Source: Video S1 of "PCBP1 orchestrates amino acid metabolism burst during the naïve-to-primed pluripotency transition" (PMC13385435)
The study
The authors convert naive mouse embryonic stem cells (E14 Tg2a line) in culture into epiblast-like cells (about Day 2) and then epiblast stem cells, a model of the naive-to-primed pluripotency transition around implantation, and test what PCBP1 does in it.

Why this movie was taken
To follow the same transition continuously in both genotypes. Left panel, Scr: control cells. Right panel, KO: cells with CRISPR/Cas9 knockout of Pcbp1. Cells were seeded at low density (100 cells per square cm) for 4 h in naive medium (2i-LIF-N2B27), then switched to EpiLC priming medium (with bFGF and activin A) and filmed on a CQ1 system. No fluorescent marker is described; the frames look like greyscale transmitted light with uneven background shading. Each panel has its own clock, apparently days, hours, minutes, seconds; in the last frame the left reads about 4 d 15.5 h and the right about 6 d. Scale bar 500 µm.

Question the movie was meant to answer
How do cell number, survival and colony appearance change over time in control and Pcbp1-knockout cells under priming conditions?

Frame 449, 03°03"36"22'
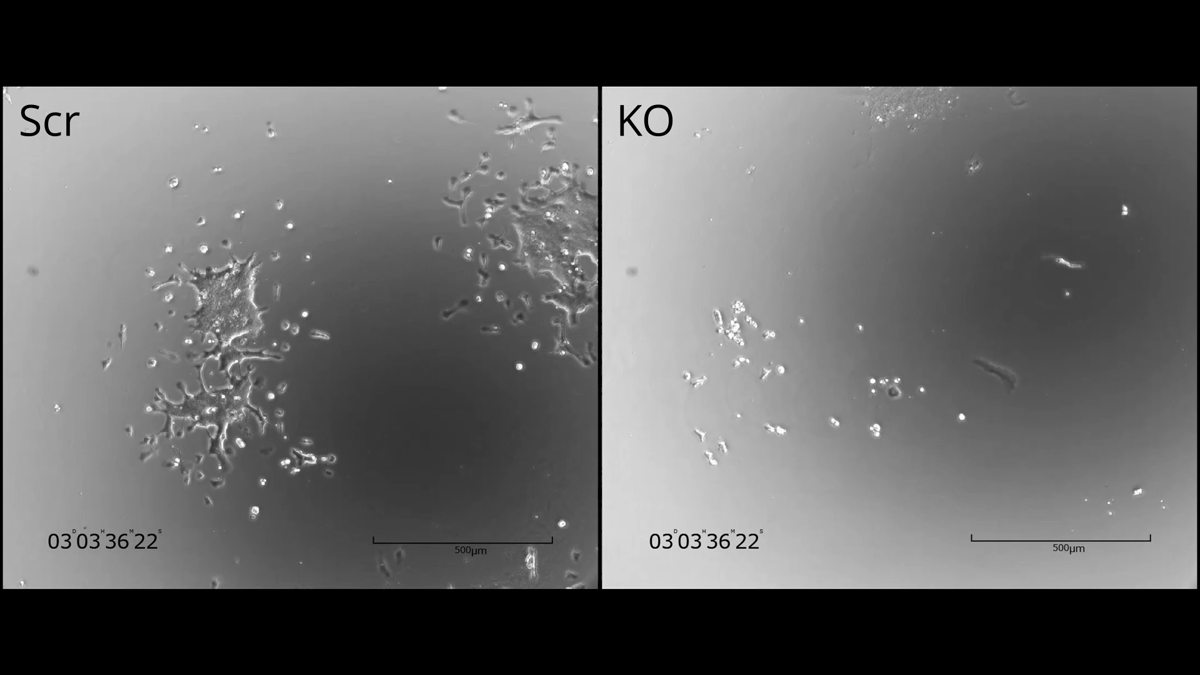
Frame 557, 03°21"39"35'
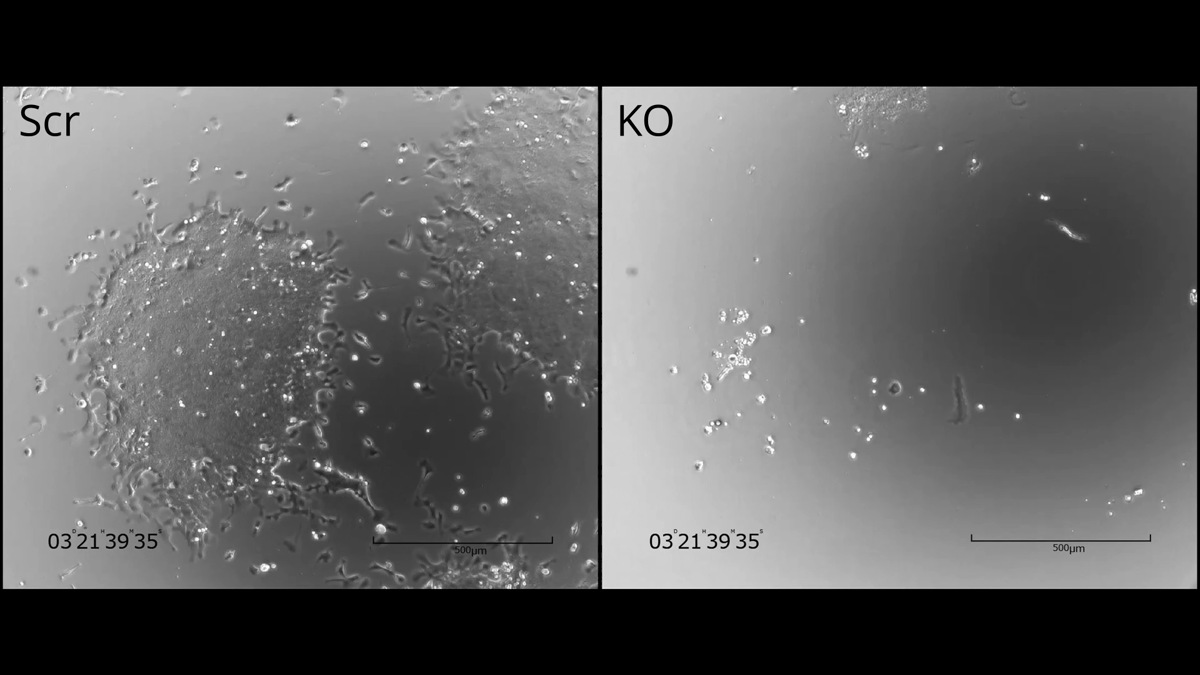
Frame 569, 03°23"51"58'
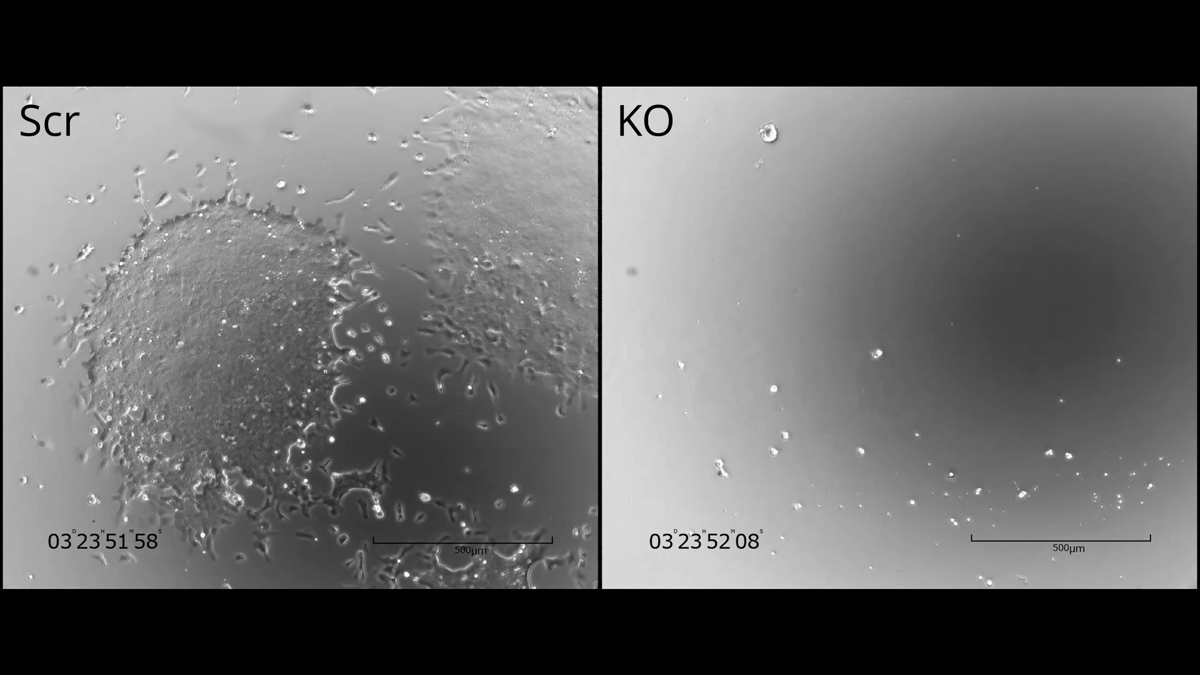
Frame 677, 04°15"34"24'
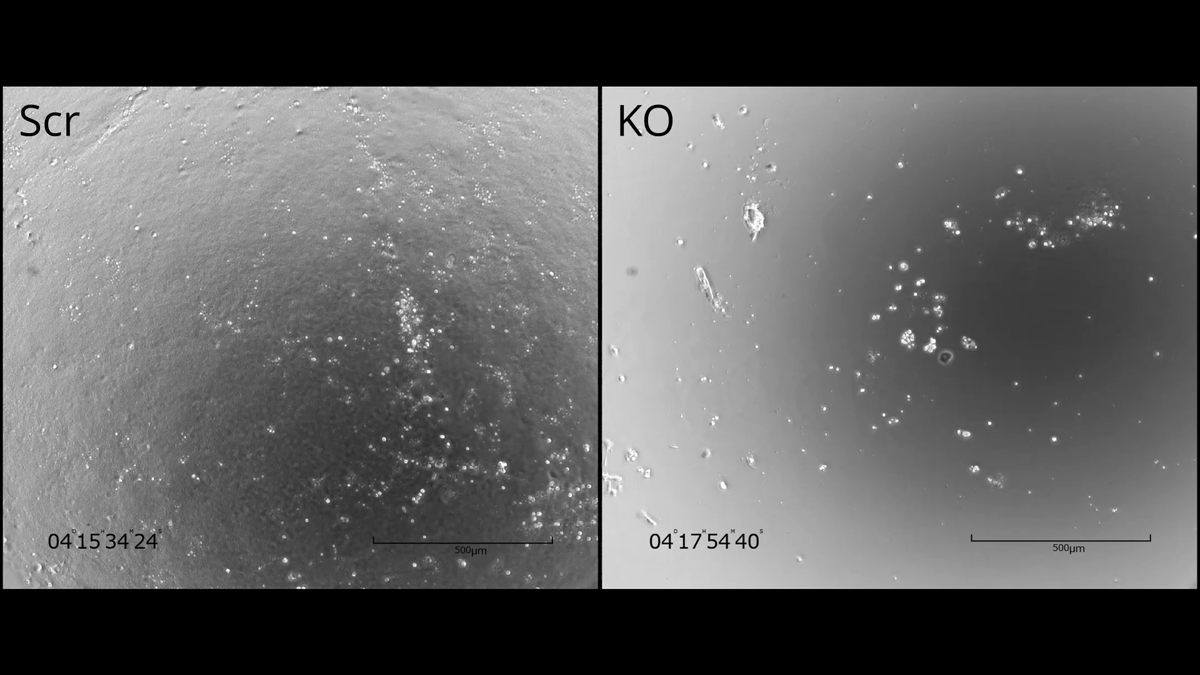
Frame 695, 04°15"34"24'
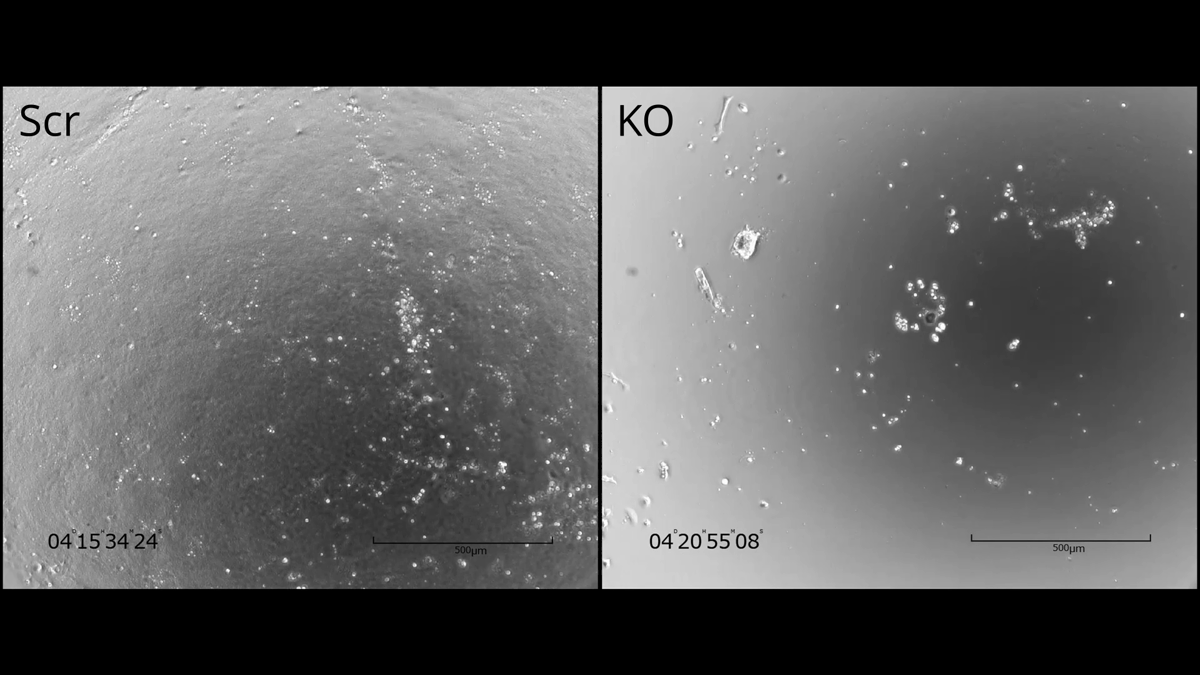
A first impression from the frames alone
Two control sheets meet with unlike fronts: one scalloped and smooth, the other loose and spindly. Seen: before contact, the left sheet's gap edge becomes a chain of smooth concave scallops with a continuous rim. The right sheet's facing edge stays fuzzy, with spindle cells leaving it. Both share genotype, medium and age. In other epithelia, concave scallops suggest contractile cables between anchors, and spindly edges suggest crawling. Inference: primed clones may hold two alternative edge states, set by clone history, local density or lineage bias. Oblique lighting could exaggerate rim brightness on one side, but does not readily explain the difference in edge geometry or cell dispersal.

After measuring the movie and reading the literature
Scalloped sheet edges appear in both control clones
Just before two sheets of control stem cells merge, one facing edge is a row of smooth hollows and the other is ragged with spindly cells, but both sheets show both kinds of edge at some other place or time, so this one gap does not show two fixed kinds of clone.

Two control sheets, grown from sparse cells in priming medium, close a gap around day 4. The first reader saw unlike fronts and suggested alternative edge states held by clones. What cannot be tested here comes first: there is one gap, no marker, no rotated view and no measurable cell density.

The contrast is real. In 12 sampled frames (521-587), the left gap edge shows a smooth hollow in 11, the right facing edge clearly in 4. In 557-587 it is 6 of 6 against 0 of 6. Three traced hollows have radii 18-38 um. The tally is by eye, unblinded, and successive frames are not independent. The words "smooth" and "continuous" go too far: cusps interrupt the left rim, and spindly clusters project from it at 521-551.

A fixed clone state predicts one edge type per sheet. Both sheets bordering the gap, 2 of 2, show both types. At 571 the left sheet's north edge has five hollows (34-149 um) with dark rims, easily missed in stills, and its west and south-west edge is loose. At 501-517 it had smooth bays on opposite sides. The right sheet at 545 had hollows on its west edge (41 um) and lower edge (62 and 37 um). A third sheet also has hollows.

Some evidence goes against my reading. The right sheet's west-edge hollows lie high, around or above the top of the left sheet, and are gone by 557, so the narrowest facing stretch stayed ragged. That fits a local or sheet-level bias, and I put density or spreading differences at 0.25. Right-sheet texture is coarser, but so is the eastern left sheet.

Lighting matters. Rims are bright at the gap edge, dark at the north edge, and shading and focus shift between frames 565 and 567. Shape persists with either rim sign, and hollows precede the shift, so lighting alone is unlikely.

I commit, at 0.6, to local edge configurations available to both sheets. Seen: shapes, counts, rim sign. Untested: cause, and whether hollows contain contractile cables. In MDCK gaps, cables at concave stretches and lamellipodia at protruding tips share one edge; what remains new is a similar look in unmarked priming mouse ES sheets. The paper describes only monolayer formation; its Figure 2B shows smooth concave gap rims without comment. Interest is low.

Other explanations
1) Local or sheet-level difference in density, age of contact or spreading that biases the right edge to crawling: about 0.25. For: persistent asymmetry and coarser right-sheet texture (x-autocorrelation lag 2 0.48-0.57 at frames 551-575 against 0.25-0.28 in the left core). Against: the east part of the left sheet is also coarse (0.36-0.46), so texture partly follows position. Cell density not measurable here. 2) Fixed clone-specific edge states or lineage bias: about 0.08. For: same asymmetry. Against: 2 of 2 sheets show both types. 3) Lighting or focus alone: about 0.07. For: rim sign depends on side (+38 to +64 gap, -21 to -43 north); left scallops look stronger after the 565-567 change. Against: hollow shape persists with either rim sign and arcs precede that change. A west-facing edge may show low contrast (the left sheet's own west edge looks loose as well), so part of the asymmetry could be optical; no rotated view exists to test it.

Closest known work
Nearest: PMC4510701 (opened, passages), MDCK gaps: actomyosin cable strongest at concave stretches, lamellipodia favour protruding tips, both along one continuous edge. Same: smooth hollows and protrusions on one edge. Differs: cell type, imposed geometry, markers and curvature tests. Left as new: only that similar-looking edges occur in priming mouse ES sheets, unmarked. PMC12527913 (opened, passages): crawling at convex, purse-string at concave edges, including natural gaps. PMC4585749 (opened, passages): human ESC colony edges rich in F-actin and active myosin; traction changes with curvature; the passages read do not describe scalloped against spindly fronts. PMC9276766 (opened, passages): colliding MDCK sheets with density or size mismatch displace one another; about boundary motion after contact. PMC13404738 (not opened, abstract opening): partial EMT and gap closure.

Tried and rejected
Texture-mask edges and kymograph: swallowed or dominated by isolated cells; no front speeds claimed. Automatic arc detector: missed the visible gap scallops, so its output is discarded. Polar rim polarity: almost no valid rays on the gap side, and its positive north values disagree with the traced dark rims; I suspect bright debris, not checked; discarded. Isolated-cell light-direction calibration: too scattered for one light axis. A check gave no output; parts rerun. Cell density, protrusion frequency and shed-cell density were not measured. My first reading, 'chance snapshot', was weakened by the tally in a check and lowered from 0.8 to 0.6.

